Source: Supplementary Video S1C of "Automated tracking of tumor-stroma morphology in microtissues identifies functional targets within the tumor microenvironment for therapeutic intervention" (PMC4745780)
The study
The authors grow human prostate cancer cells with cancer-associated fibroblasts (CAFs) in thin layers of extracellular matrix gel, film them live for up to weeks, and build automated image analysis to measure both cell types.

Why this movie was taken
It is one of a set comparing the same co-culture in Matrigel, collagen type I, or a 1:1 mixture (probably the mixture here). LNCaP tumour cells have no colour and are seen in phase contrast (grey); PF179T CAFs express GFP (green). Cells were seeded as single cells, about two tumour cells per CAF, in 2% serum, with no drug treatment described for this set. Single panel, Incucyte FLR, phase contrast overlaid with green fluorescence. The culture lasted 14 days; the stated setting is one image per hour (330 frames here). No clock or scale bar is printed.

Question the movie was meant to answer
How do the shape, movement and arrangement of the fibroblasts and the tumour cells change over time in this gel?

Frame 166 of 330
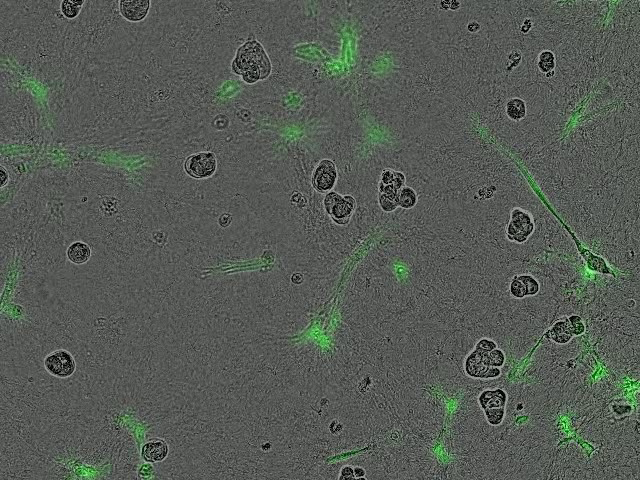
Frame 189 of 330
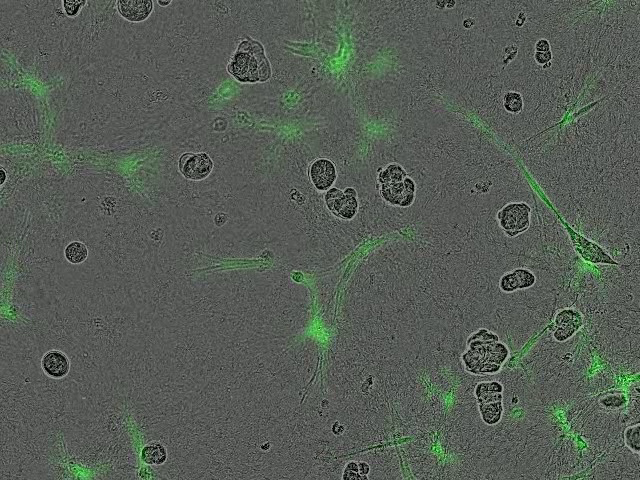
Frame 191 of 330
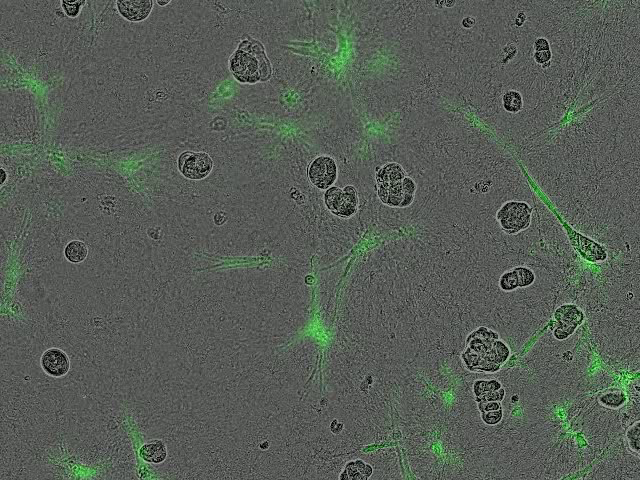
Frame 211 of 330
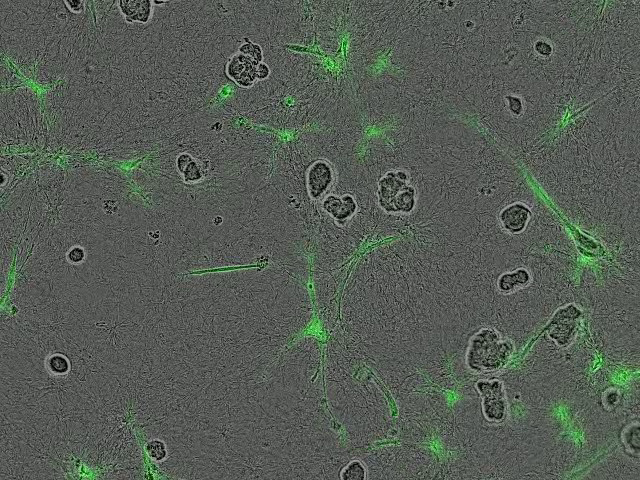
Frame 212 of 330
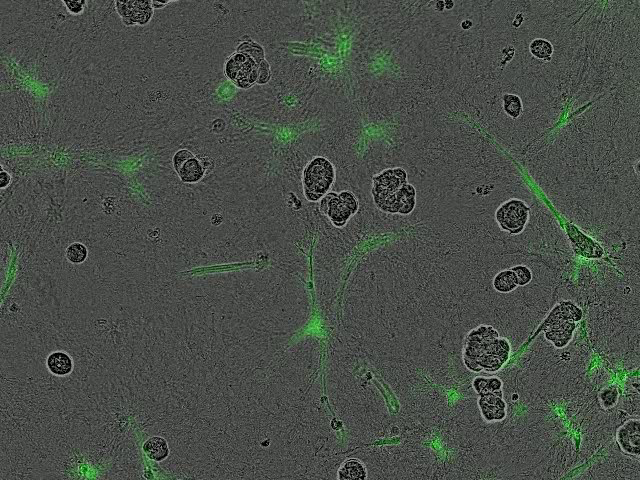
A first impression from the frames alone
One body changes from tumour lobes, to a tapered GFP-edged form, to a sheathed multicellular cluster. Seen: at 123-151 tumour-like lobes sit at a GFP node. At 132-142 and again at 166-191 the object is angular or spear-shaped and continuous with the long process. At 217-264 it is a wedge with GFP throughout or at its edges. By 286-330 it has a granular, lobed interior with GFP in patches and streaks, and the long process has gone. Inference: a fibroblast wrapped a tumour cluster, deformed it for days, then relaxed. GFP inside could instead mean engulfment, GFP uptake by tumour cells or simple overlap. Reversible moulding of a living tumour cluster by a single fibroblast is the unusual part.

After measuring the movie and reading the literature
Fibroblast-attached tumour cluster reshaped, released, reshaped again
In one culture, one small clump of prostate cancer cells attached to green fibroblasts lost its lobes, regained them within a couple of frames, was drawn into a taper for about 120 frames, and then grew into a blunt two-lobed cluster with green streaks.

What this movie cannot test comes first. It has no tumour label, nuclei, depth or force measurement, so whether a fibroblast covers the cluster, and whether it pulls on it, remain inferences.

What is seen happened once, to one cluster. Until about frame 126 a few unlabelled tumour cells sit as dark lobes beside a branched green fibroblast. Within a few frames green spreads over them and the lobed outline becomes smooth. At 150-151 three round lobes return. By 162 the cluster is drawn out again in line with a long fibroblast process, and it stays spindle- or wedge-shaped until about 285. It then shows two lobes and green streaks while the process fades, between about 296 and 304.

The shape change is large: aspect ratio 1.1-1.3 at 151-158 against 2.1-2.8 at 166-276. The first smoothing comes with a green step from 16 to 44, which falls to 27.5 on release. A neighbouring cluster and whole-frame brightness barely move in those frames, so the step is local. At frame 260 the other 18 tumour bodies measured read at most 15.8, against 56.5 here.

Several results count against the first reader's account of one wrapping fibroblast. Green did not rise when the second taper began, so covering went with one onset of two. Total green increased almost sixfold up to frame 260, so it was not a fixed amount being diluted. At least two fibroblast structures touch the cluster. At the end it is blunt but still elongated. A nearby organoid is drawn out and blunts again with green only at its ends, so pulling may be enough. In collagen, tapers occur without cover; in Matrigel, a green cell lies within an organoid outline without taper. Neither movie repeats the full sequence.

My best explanation is pulling or squeezing by attached fibroblasts, with partial covering possible for part of the time. The late growth is ordinary for this gel.

The source paper already says that fibroblasts pull organoids, cites this video, and shows tapered organoids, flat close apposition, and fibroblast arms within an organoid outline. The nearest other work shows fibroblast rings that deform tumour clusters and relax when contractility is blocked. What is left is one example of unprompted release and re-seizure. Nuclear and membrane labels with z-stacks would test covering; cutting the process would test force.

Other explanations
1. Pulling through matrix or attachment only, green merely overlapping in depth: about 25% as the whole account. For: second onset without a green rise, a check organoid, source Fig 3A. Against: local green step and outline smoothing together at 127-149, reversed at 150-151. It is included as a mechanism in the best explanation; here it is the sole one.
2. Taper is the fibroblast soma with tumour cells beside it: about 8% for the whole span, more for parts of 142-149 and 164-191, where outline and process merge. Against: the outline grows continuously into a two-lobed cluster. Only nuclei would exclude it.
3. Tumour cells took up GFP: about 5%. Total green did rise to 260, which does not exclude it. Against: streaks and patches, not even fill, and 18 other bodies stay at 15.8 or below.
4. Fibroblast inside the cluster or in its cleft at the END: about 40%, compatible with the best explanation. Matrigel example at 276-328; Fig S5B shows fibroblast arms within an organoid outline.
5. Focus, drift or display artefact: under 3% (controls).

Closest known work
NEAREST: PMC10618488 (passages opened). CAF rings encapsulate, deform and bud cancer clusters and organoids; blocking contractility relaxes ring and bud. Same: CAFs actively and reversibly mould live clusters. Differs: multicellular ring, imposed release.
PMC10869726 (passages opened): fibroblasts enwrap spheroids under confinement and retract within 10 h of release. Differs: capsules, imposed release; no enwrapping seen without confinement.
PMC10805323 (passages opened): contractile fibroblast loops fold mammary organoids; inhibitors retract branches. Differs: normal epithelium.
PMC4745780 (source, opened): pulling and tapering reported.
PMC5640679 and PMC11393902: abstract openings only.
LEFT AS NEW: one example of an unprompted release and re-seizure of the same cluster in gel.

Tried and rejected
Automatic segmentation merged the body with fibroblasts and gel. The focus test failed its positive case. Conserved total green was withdrawn: it rose almost sixfold from 158 to 260 and was roughly level only afterwards. 'Green rises with each taper' was rejected: 1 of 2 onsets. 'Single fibroblast', 'round at the end' and 'process gone by 286' were rejected. The fixed disc after 263 samples changing parts of a growing body and was not interpreted. Five searches found no closer case.

